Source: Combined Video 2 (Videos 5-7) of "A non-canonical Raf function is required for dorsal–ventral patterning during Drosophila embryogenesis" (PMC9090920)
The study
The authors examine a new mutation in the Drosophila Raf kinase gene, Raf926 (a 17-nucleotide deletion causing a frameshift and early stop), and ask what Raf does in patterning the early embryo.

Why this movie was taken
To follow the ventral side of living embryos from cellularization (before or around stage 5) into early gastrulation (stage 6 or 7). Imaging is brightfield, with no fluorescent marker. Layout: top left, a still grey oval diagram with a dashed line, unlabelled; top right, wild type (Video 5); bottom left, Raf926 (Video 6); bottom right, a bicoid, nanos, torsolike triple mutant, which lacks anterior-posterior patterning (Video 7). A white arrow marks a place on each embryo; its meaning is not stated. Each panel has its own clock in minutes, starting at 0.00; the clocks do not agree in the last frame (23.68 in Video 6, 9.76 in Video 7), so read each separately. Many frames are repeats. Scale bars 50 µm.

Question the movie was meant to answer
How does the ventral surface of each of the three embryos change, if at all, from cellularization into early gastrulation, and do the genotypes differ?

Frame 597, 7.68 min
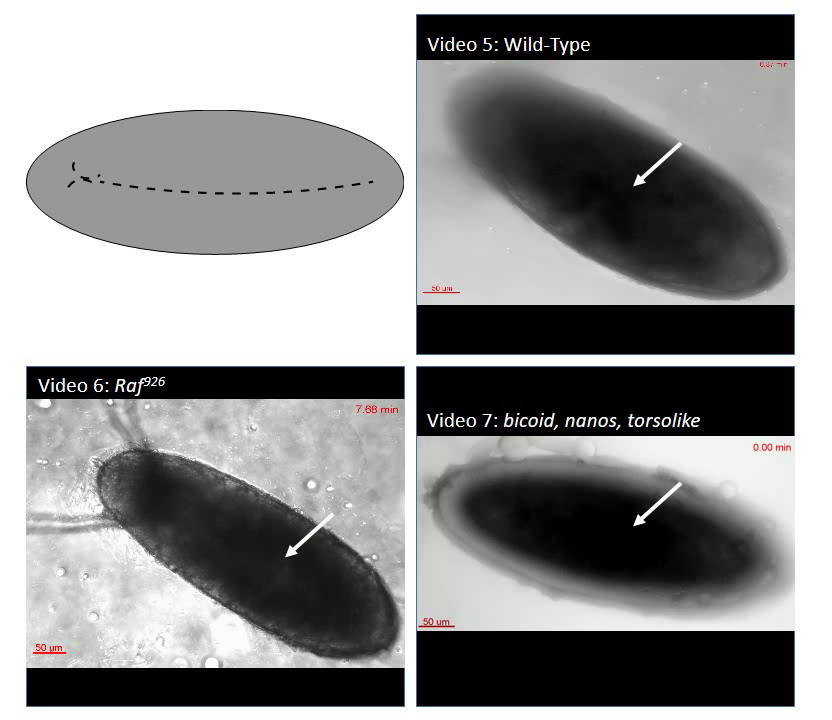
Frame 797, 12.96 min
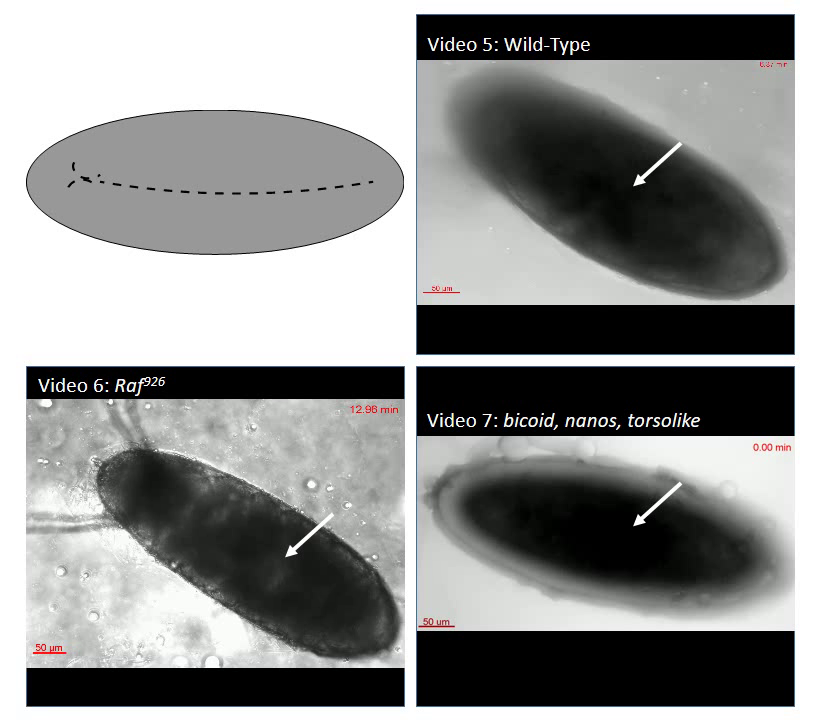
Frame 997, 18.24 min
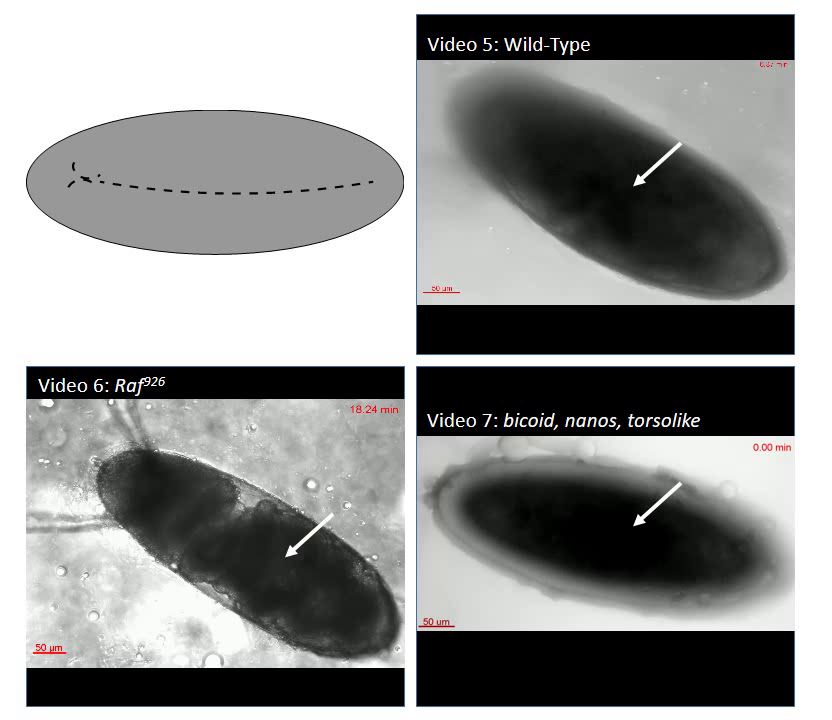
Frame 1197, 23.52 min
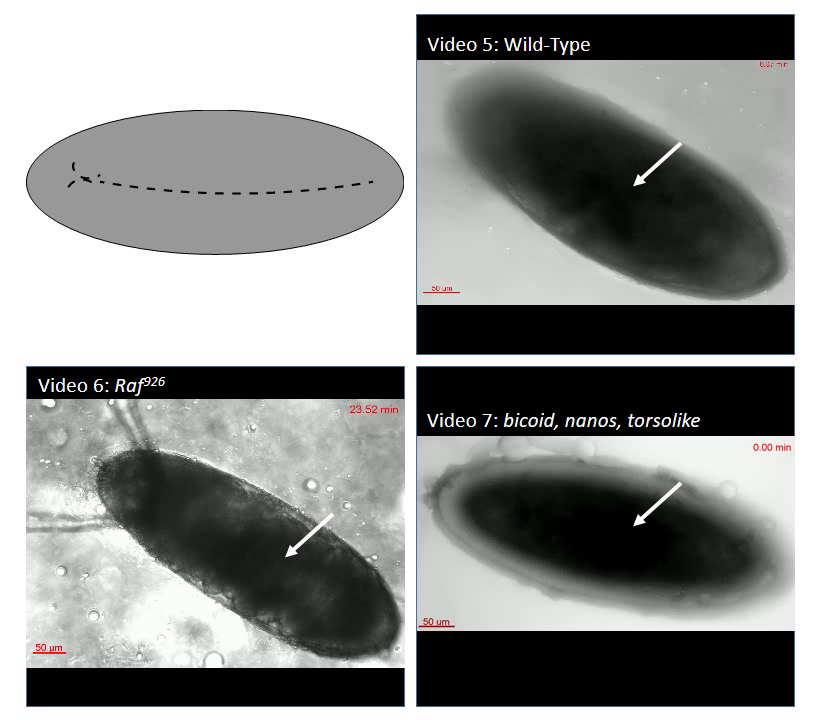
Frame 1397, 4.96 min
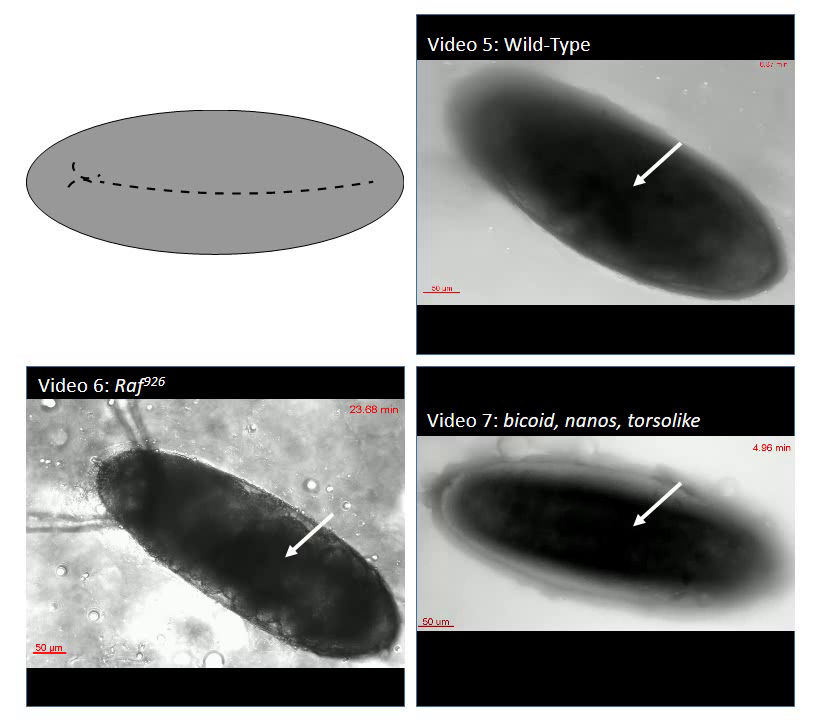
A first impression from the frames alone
Two successive deep transverse folds form and then unfold in the Raf926 embryo. Seen: a shallow dip at about 30% peaks near 13 min and flattens by about 14.7 min. A second dip at about 44% deepens from about 14.2 min to roughly 40 µm, with a clear gap under the eggshell, and is nearly smooth by 23.5 min. Pale oblique bands cross the yolk between the two sites while the notch is deep. Known: wild type makes a stable cephalic furrow and temporary dorsal transverse folds, and dorsalized embryos can extend dorsal behaviour around the circumference. Inference: the pair may be an unstable cephalic furrow followed by a dorsal-type transverse fold spread into lateral or ventral territory. That would make it a mechanical sign of dorsalization rather than damage. Passive buckling without a ventral furrow or polar movement, or a dying contraction, would look similar.

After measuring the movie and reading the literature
Fly embryo without belly fate briefly creases crosswise
One Raf-mutant fly embryo that fails to make its belly furrow instead forms a small crosswise crease and then a deep one that shifts backward and shallows within minutes, and the source paper already prints that deep crease without naming it.

The cause of these folds cannot be tested here: no fate or myosin marker, no laser cut and no dorsal-null or torso-null embryo was available. The controls were compared only by eye.

What is seen, in one embryo of one measured, is real folding. I straightened the Raf926 embryo and measured the bright gap inside its fixed outline. On the arrow side a small crease near 30% of body length peaks at about 13.5 min and is gone by about 14.7. A second opens near 43% from 14.2 min, reads 48 µm at 18.4 min and 15 µm at 23.5. The measure also counts pale tissue, so the first crease's 33 µm is inflated; by eye it is slight.

Two corrections follow. The second crease does not simply flatten where it formed: between 16 and 23 min its edges move about 45 and 58 µm backward, and 18 µm still remains at 47-55% at the end. And the opposite margin also lifts from the shell. That second point is weaker in numbers. The opposite reading peaks at only 23 µm, another site there read 21 µm before any fold, bright patches preceded the folds, and that gap did not travel. I therefore do not claim one complete moving ring.

Some transverse constriction appears in 3 of 6 other Raf926 embryos and is not clear in the other three. The small-then-deep sequence appears in none of the six. The single bnt embryo shows a ventral furrow and no such fold, and wild type one lasting notch, but these films are short and blurred at the margins.

The source paper already prints this embryo's deep fold and later relaxation in Supplementary Fig. 2C-D, describing 'abnormal twisting and turning'. Its Fig. 1F'' shows serial rings around another mutant embryo. It reports dorsalized cuticle and gene expression and a disrupted cephalic furrow. In the passages I read it does not name or time the folds.

The best reading is that this is an early form of the mutant's known abnormal transverse folding. Whether dorsal-type cells fold actively, or a sheet without its cephalic furrow buckles, stays open. Variable, short-lived folds are known in cephalic-furrow mutants, which makes buckling at least as credible as the reader's dorsal-fold idea. A dying embryo is less likely but not excluded, since filming stops at 23.7 min. Absolute rates are unsafe. What is new is a measurement in one embryo: low interest.

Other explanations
Probabilities overlap, since causes can combine; none is tested. (1) Passive buckling after loss of the cephalic furrow, about 0.35. FOR: btd/eve/prd mutants make variable head-trunk folds that fold and unfold faster than the normal furrow; paper says the cephalic furrow is disrupted. AGAINST: those folds are shallow and arise with germ-band extension, which the paper calls disrupted; fold 2 is deep and mid-body. (2) Reader's version, unstable cephalic furrow then dorsal fold, about 0.15. FOR: fold 1 near the head-trunk boundary. AGAINST: no marker; fold 1 small and gone in about 2 clock min; sequence in 0 of 6 others. (3) Yolk flow or a contraction wave as a contributor, about 0.3. FOR: sliding gap, moving pale bands, 'yolk movements' in the legend. AGAINST: flow alone does not obviously set transverse sites; no flow was measured. (4) Dying or damaged embryo, about 0.15. FOR: scalloped margins, lethal genotype. AGAINST: gap closes again, no leakage seen; but this embryo's fate after 23.7 min is not filmed. (5) Loss of terminal signalling rather than dorsoventral fate, about 0.15. AGAINST: the one bnt embryo shows no such fold by eye in about 10 clock min, too short to exclude. (6) Splice, drift or display artefact, about 0.03: fixed shell, smooth kymograph.

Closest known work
Nearest: PMC9090920 (source; opened) prints this same fold and its relaxation (S. Fig. 2C-D) and serial rings (Fig. 1F''). Left as new: only the timing, depth and backward shift in one embryo. PMC12527948 (opened in part): variable, short-lived ectopic folds in cephalic-furrow mutants; same transience, different genotypes and shallower. PMC11466282 (opened in part): gd9 dorsalized embryos, and microtubule-dependent dorsal folds in wild type; no passage found on folds in dorsalized embryos. PMC4846315 (opened in part): bnt embryos internalise mesoderm without cephalic furrow. PMC7717907 (opened in part): 4/5 induced dorsal furrows revert. PMC12527943: abstract opening only. Classic dorsal-class descriptions of symmetrical folding: from memory, not checked.

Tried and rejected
Rejected: crease on the arrow side only (opposite margin gaps too, by eye); simple unfolding in place (arrow-side gap shifts). Withdrawn from my first draft: a 50-80 µm shift (edges moved about 45 and 58 µm); closely matched timing on the two margins (opposite bright runs start earlier); 'nearly circumferential rings' as seen in this embryo (only two margins are visible). Ignored in kymographs: arrow at 0.60-0.65, frame-edge band at 0.75-0.93, fixed bright bead at about 0.31-0.33 on the opposite margin. Not done: gap measurement on wild type, bnt or other Raf926 embryos (all by eye); complete splice test; absolute timing (control furrows close in only a few clock minutes).

